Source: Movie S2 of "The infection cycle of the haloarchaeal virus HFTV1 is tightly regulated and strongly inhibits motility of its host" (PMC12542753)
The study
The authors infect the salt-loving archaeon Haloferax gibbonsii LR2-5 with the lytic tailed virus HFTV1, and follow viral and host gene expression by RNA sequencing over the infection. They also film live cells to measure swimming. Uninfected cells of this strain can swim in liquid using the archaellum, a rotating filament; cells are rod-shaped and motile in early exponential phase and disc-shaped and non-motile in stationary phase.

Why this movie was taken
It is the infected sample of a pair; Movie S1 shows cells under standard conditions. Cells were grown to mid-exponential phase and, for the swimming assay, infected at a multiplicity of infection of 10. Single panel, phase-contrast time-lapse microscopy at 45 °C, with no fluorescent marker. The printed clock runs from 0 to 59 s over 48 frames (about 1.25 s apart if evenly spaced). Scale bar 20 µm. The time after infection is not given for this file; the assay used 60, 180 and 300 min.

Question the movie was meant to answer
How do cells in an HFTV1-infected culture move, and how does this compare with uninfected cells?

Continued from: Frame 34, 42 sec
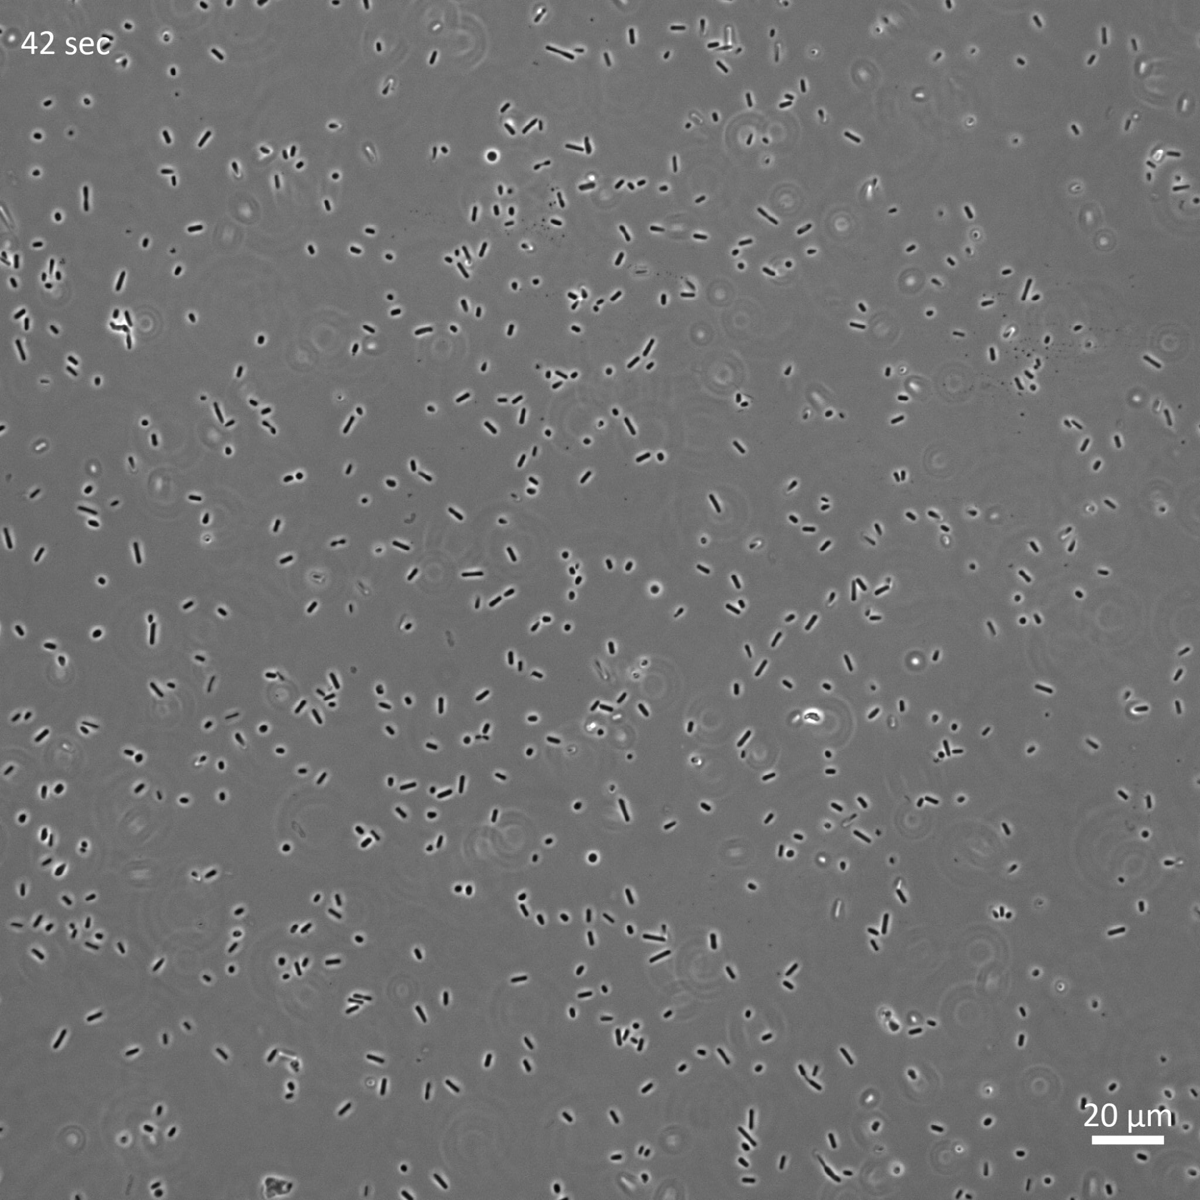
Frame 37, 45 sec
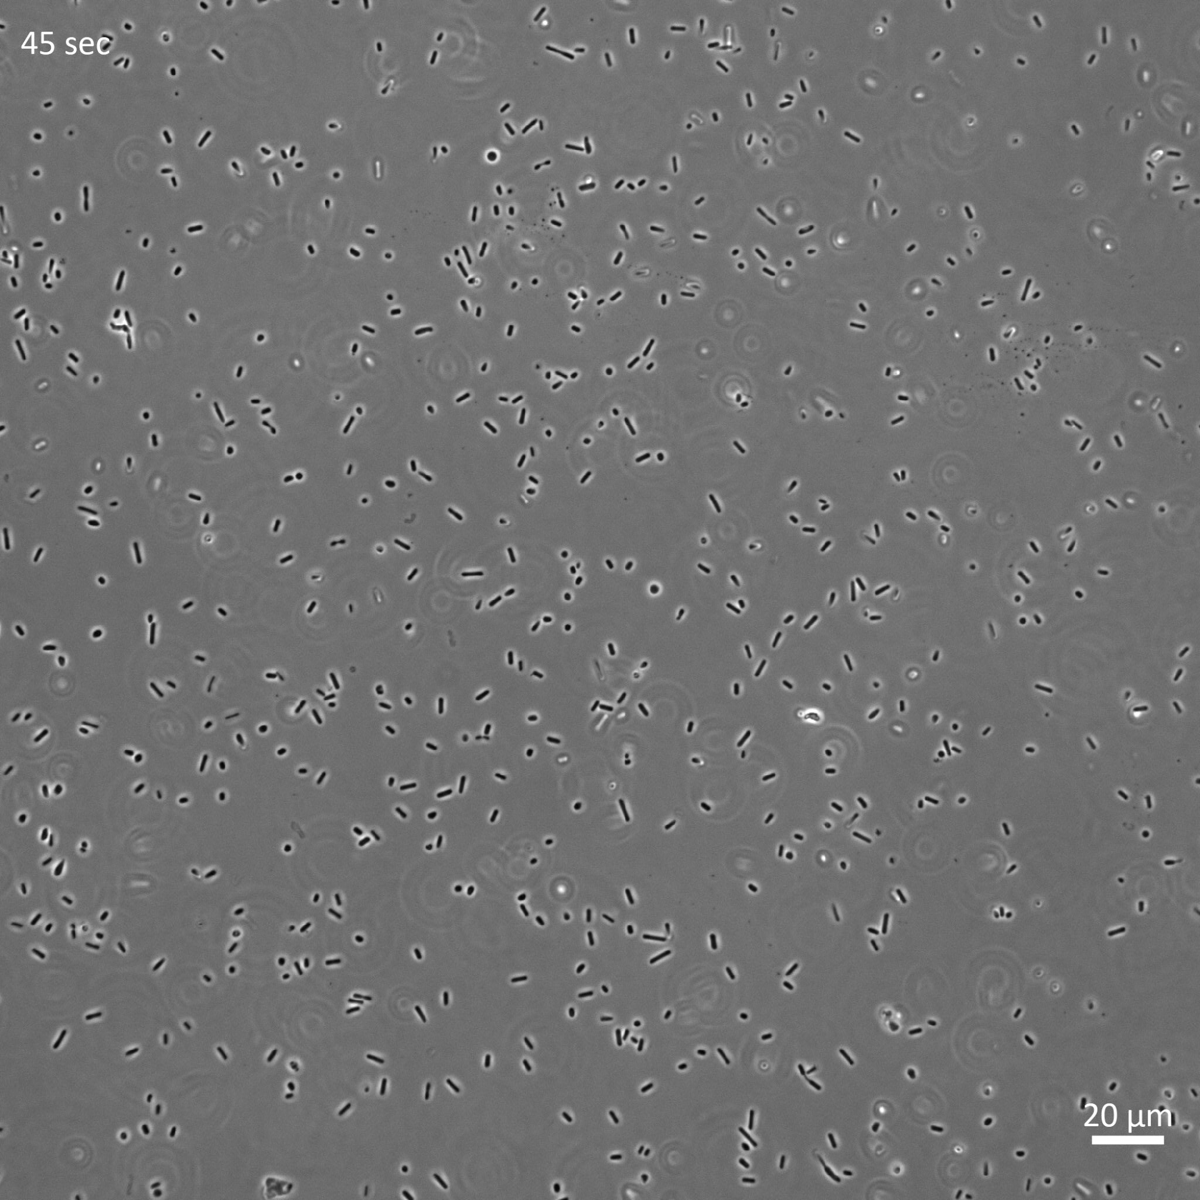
A swimmer turns while skimming the surface and then leaves it. Below the central clusters, the compact, phase-dark cell that had just come into focus while heading right now moves left and down by about 12 µm in nearly 4 s (roughly 3 µm/s), becoming a bright point with rings. Suspended cells elsewhere mostly drift only 4–6 µm down, some slightly right, so flow explains part of the descent but not the 8 µm leftward; archaellar thrust probably supplies the rest. It stays in view throughout, and its heading swings through straight down, so it turned instead of backing up along its path. Motor switching or a surface encounter could turn it.

Just above, another compact dark cell stays in focus and curves down, right and up around the edge of the central cluster at 4–5 µm/s, swimming along the surface.

In the central cluster, the bright spot lengthens again into a pale rod as its orientation changes, as a suspended rod tumbling just above the focal plane would do.

Most cells remain attached, without clear lysis, so motility is still confined to a small minority whose infection status is unknown.

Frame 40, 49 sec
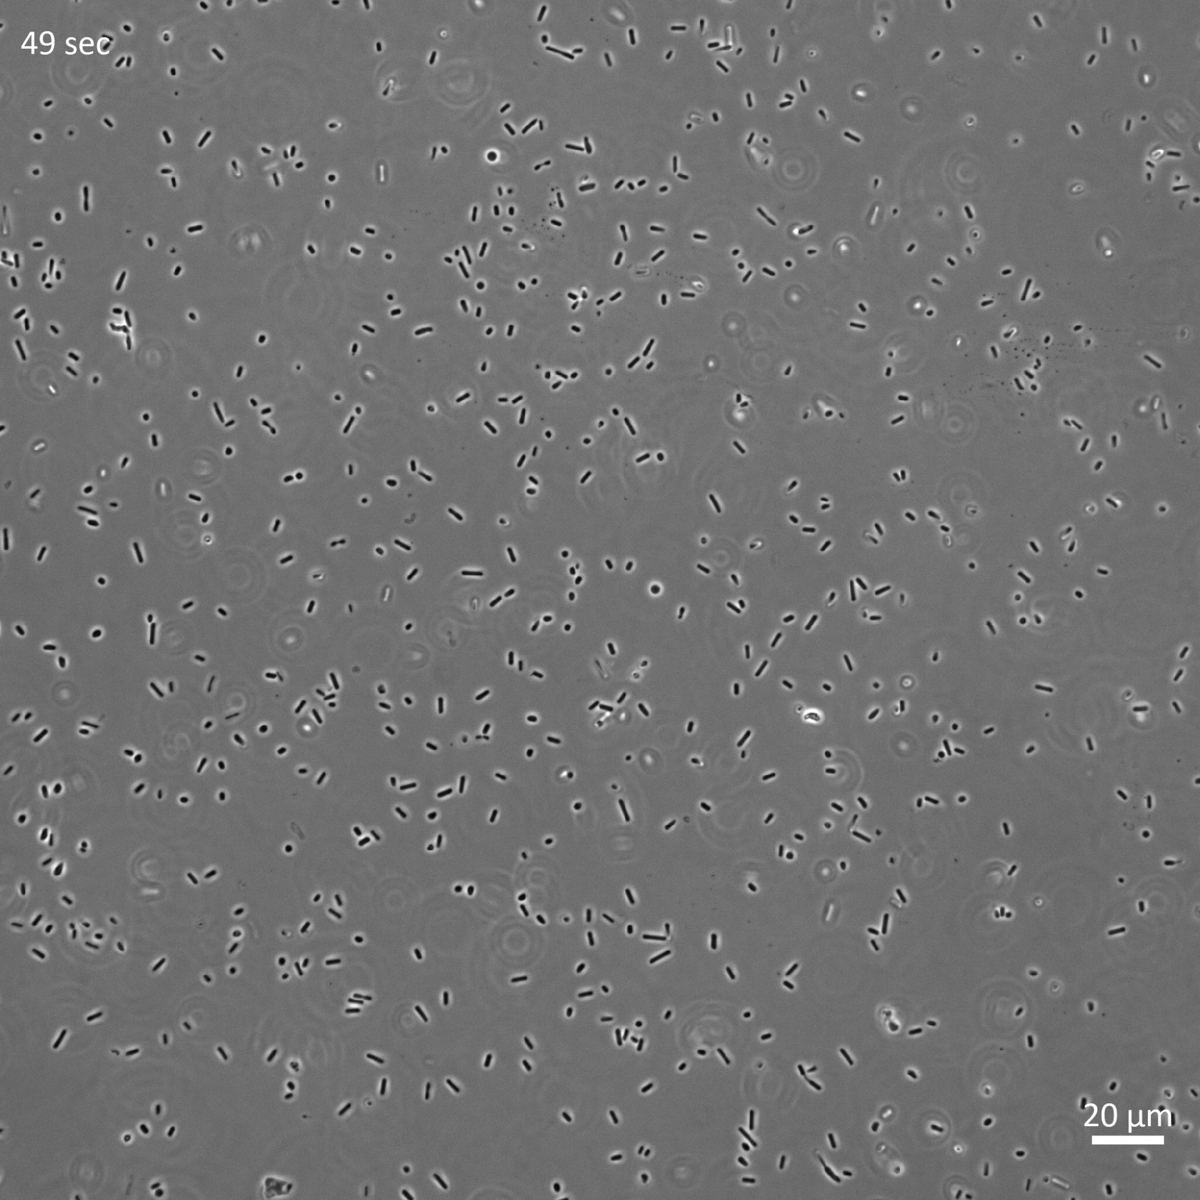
Even in-focus cells at the surface are not all held firmly. Beside the central clusters, a compact dark cell that has been curving anticlockwise turns up and back to the left, completing a loop roughly 10–13 µm across in about 9 s (4–5 µm/s). In the upper central region, a short phase-dark rod leaves its position and shifts about 8 µm up and left, against the drift, ending beside another rod. It stays sharp, and its longest step is about 4 µm, so weak archaellar swimming along the surface is likely, though its path is short. Nearby, a second rod swings to a new orientation while shifting about 7 µm down and left. Because that follows much of the drift, release from a weak tether and passive transport could explain it. Loss of adhesion and motor activity must therefore be judged separately.

Below the central clusters, the cell seen leaving focus continues left and down by about 20 µm (5 µm/s), its rings widening. Deep cells elsewhere drift roughly 5–6 µm, mostly downward, so its leftward travel favours continued archaellar thrust.

Most cells stay attached, with no clear lysis.

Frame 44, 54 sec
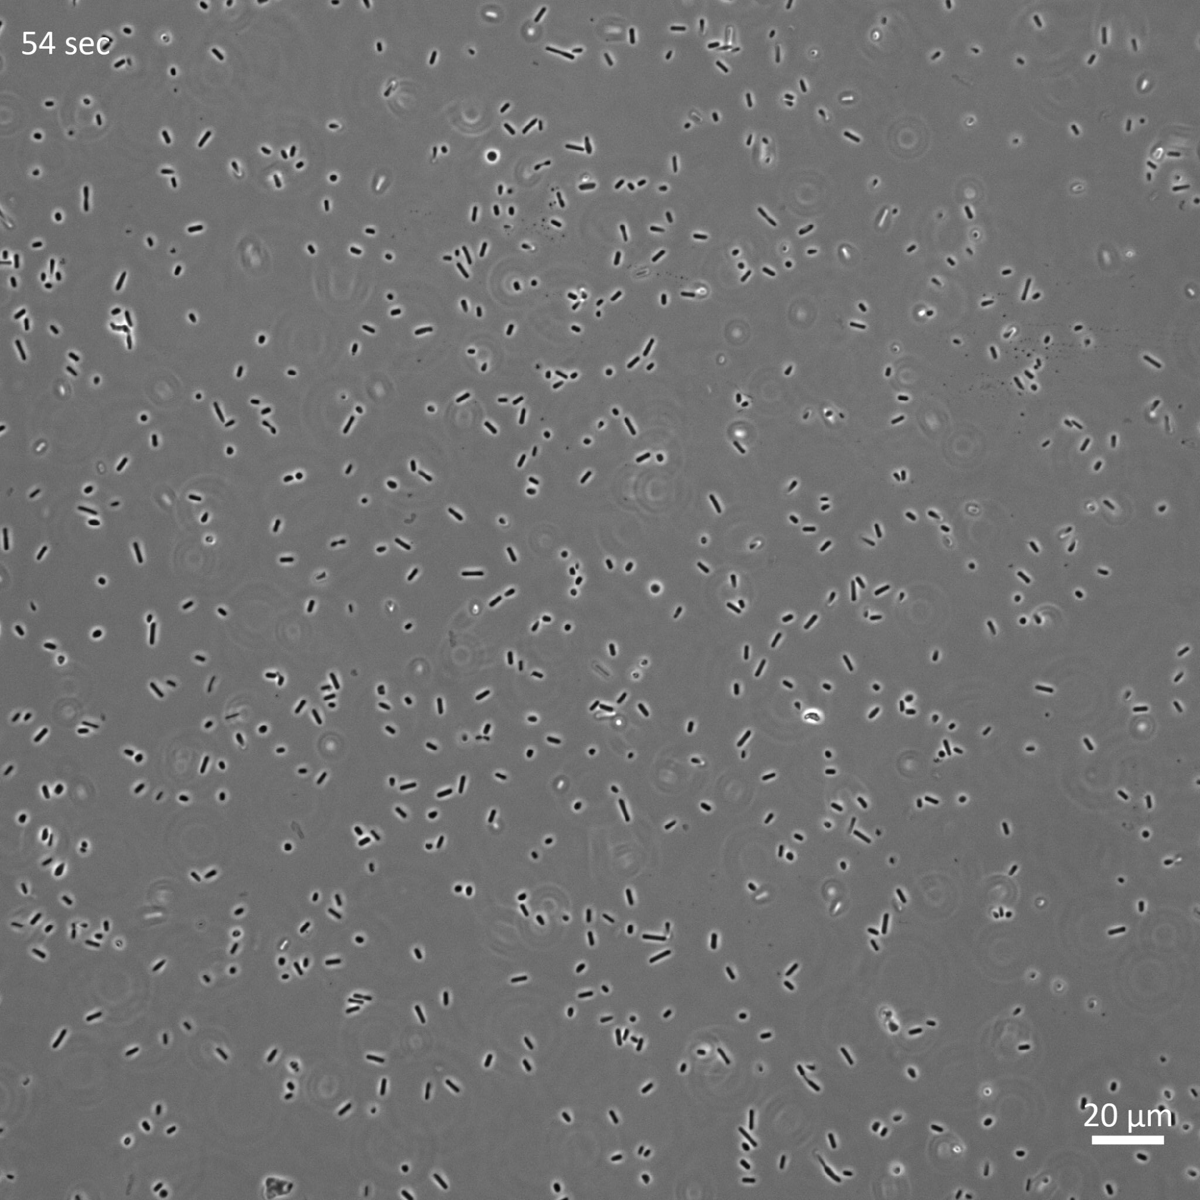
A compact cell keeps swimming in tight loops at the surface. Among the upper left-central clusters it goes up, left, down and right between attached rods, an anticlockwise circuit about 13–20 µm across in 5 s (8–10 µm/s), staying mostly in focus. Drift carries neighbours only a few micrometres in the same time, so archaellar thrust is the likely cause, and the repeated turning fits swimming close to a wall. Beside the central clusters another compact cell circles the same way at about 4–5 µm/s.

Cells also leave the surface layer and join it. A round, phase-dark cell that had paused near the same rods slips past a short attached rod and becomes ringed as it moves about 20 µm down the field, so it has risen out of focus; one step of nearly 10 µm is more than the drift supplies, so it probably swam off. Its path passes close to the looping cell, so the two can be confused. Right of centre, a ringed cell shifts about 6 µm down the field, turns phase-dark beside an attached cell and then barely moves. It has probably settled, although a second or two of stillness cannot show adhesion.

Most cells stay attached without clear lysis, and their stillness alone cannot say whether their archaella have stopped.

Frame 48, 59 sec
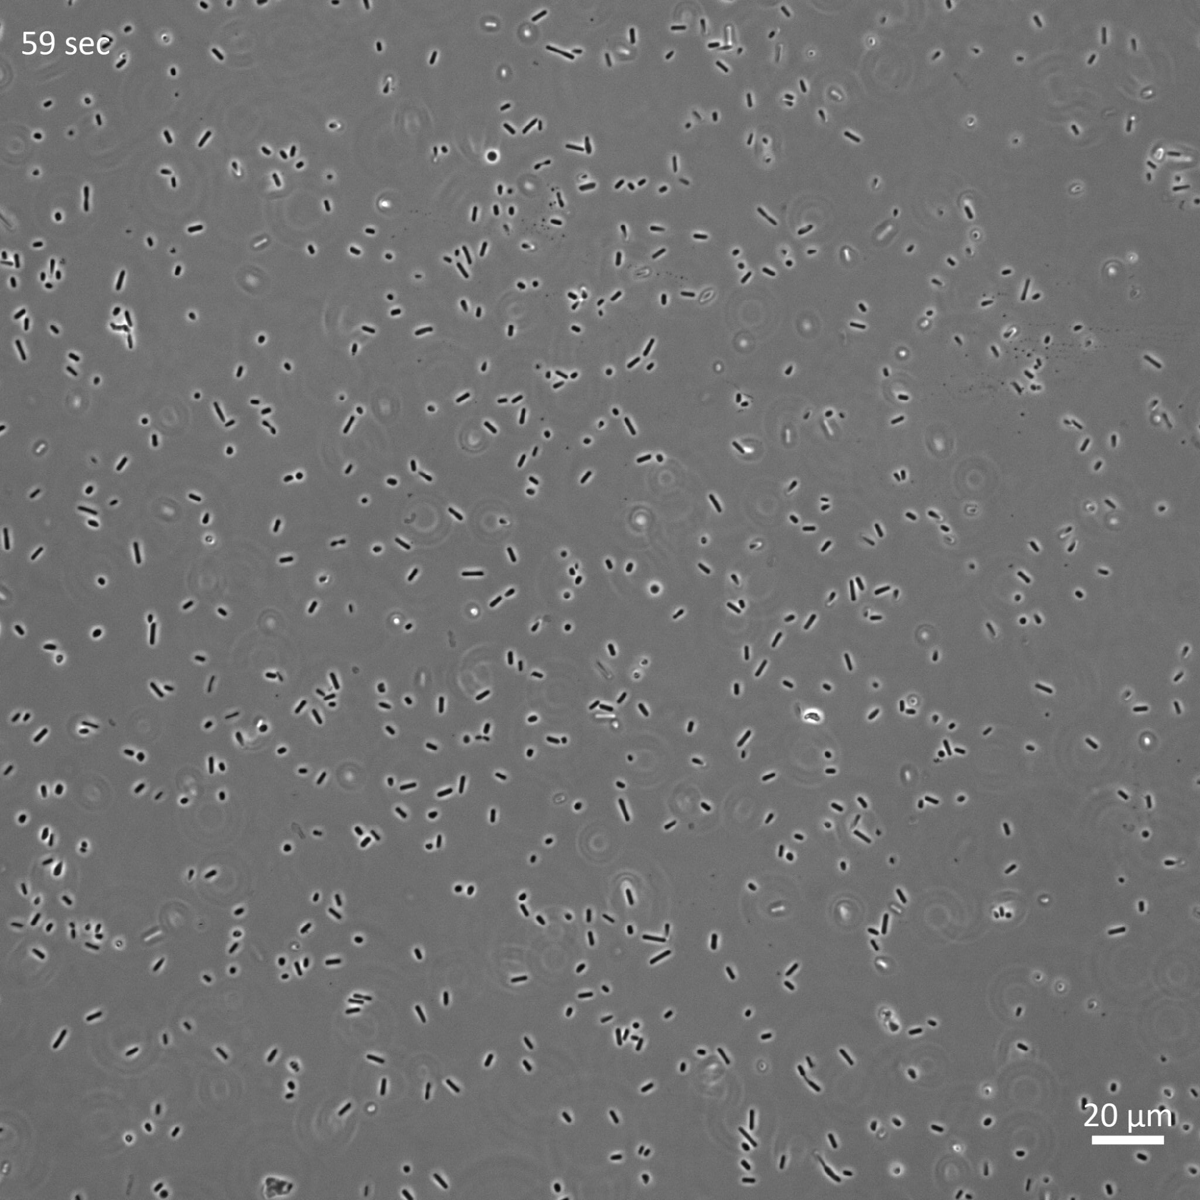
At least three cells still swim and steer as the movie ends. In the upper central clusters, the short phase-dark rod that earlier crept up to a neighbour first moves right and slightly down, slows, then curves up between attached rods and finally up and left. It covers about 22 µm of path in nearly 5 s (4–5 µm/s), staying near focus and making its longest steps, 6–8 µm, against the drift. A nearby pale cell merely drifts about 6 µm down. Thrust from rotating archaella best explains that path. Its turn is anticlockwise, as in the two other compact cells that are still looping, one at 8–10 µm/s and one at 4–5 µm/s. A shared sense of turning suggests a steady effect of swimming beside the wall more than repeated motor switching.

A ringed cell near mid-field sharpens as its drift stalls, supporting slower flow near the surface.

Most cells stay attached, without clear lysis, and archaella could also have stopped in attached cells. Infection has not abolished swimming across this culture, but in the uninfected companion movie nearly every in-focus cell moves between frames, so swimmers are far rarer here.

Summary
*Haloferax gibbonsii* swims when an ATP-driven membrane motor rotates its archaella, while adhesion can hold a cell still whatever its motor is doing. Both states probably coexist in this infected culture. From 0 to 59 s, about 95% of in-focus rods and compact cells stay put from one frame to the next, which suggests attachment, perhaps by type IV pili. From the start, many suspended cells drift together down the field at about 1 µm/s, slower near the surface, so much of the visible movement is passive. A handful of cells swim at any time, mostly at 3–10 µm/s: a round cell is followed from about 1 to 26 s, others run at 10–23 s, rods cross the field at 26–34 s, and several compact cells loop close to the surface (5–15 s and 23–59 s). Cells also land, pause for seconds and leave again. I saw no clear lysis, as expected if the film falls within the assay's 60–300 min, because HFTV1 release begins about 6 h after infection (PMC9973310).

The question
Largely answered for this pair of films. In the infected culture most cells stay put, many suspended cells drift, and a few swim. In Movie S1 nearly all cells swim: over its first ten frames only about 10% of in-focus cells are still in place after one frame and 3% after four, against 95% and 92% here. Visible motility is therefore strongly reduced but not abolished, and the remaining swimmers are about as fast as the 6.5 µm/s average reported for uninfected LR2-5 (PMC7921747), some faster. Adhesion alone does not explain the change, because many suspended cells here drift without obvious thrust. One film of each kind cannot exclude differences in culture, glass or flow. Nor can it show whether the swimmers are infected, or whether stationary cells have lost their archaella, stopped their motors or are simply attached.

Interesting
1. *Same-handed loops.* Several compact cells circle anticlockwise as displayed, 10–20 µm across, and curved tracks in Movie S1 mostly turn the same way. Bacteria circle near walls because body and filament counter-rotate (PMC4438609); a similar effect with archaella would explain it. Fairly sure of the turning, unsure of the cause. Test by tracking at higher frame rate at known distances from the glass.

2. *Compact swimmers.* Several swimmers look round, one for about 25 s, although discs are described as non-motile. They may be short rods or rods seen end-on, or shape and motility may be separable. Sure of the outline, unsure of the true shape. Test by three-dimensional tracking with a membrane dye and labelled archaella.

3. *Tethered rocking.* Some attached cells swing or flip between ring and dark rod in place, as if hinged at one point, perhaps a pole. Moderately sure of the pivoting, unsure of the tether. Test by imaging labelled pili and pilus-deficient mutants, with and without virus.

4. *Specks and a faint rod.* Tiny dark particles lie around an upper-central cluster, and one faint grey rod outline stays put throughout. They could be debris and a ghost from earlier lysis, vesicles or dirt. Low confidence. Test with DNA and membrane dyes and longer films.

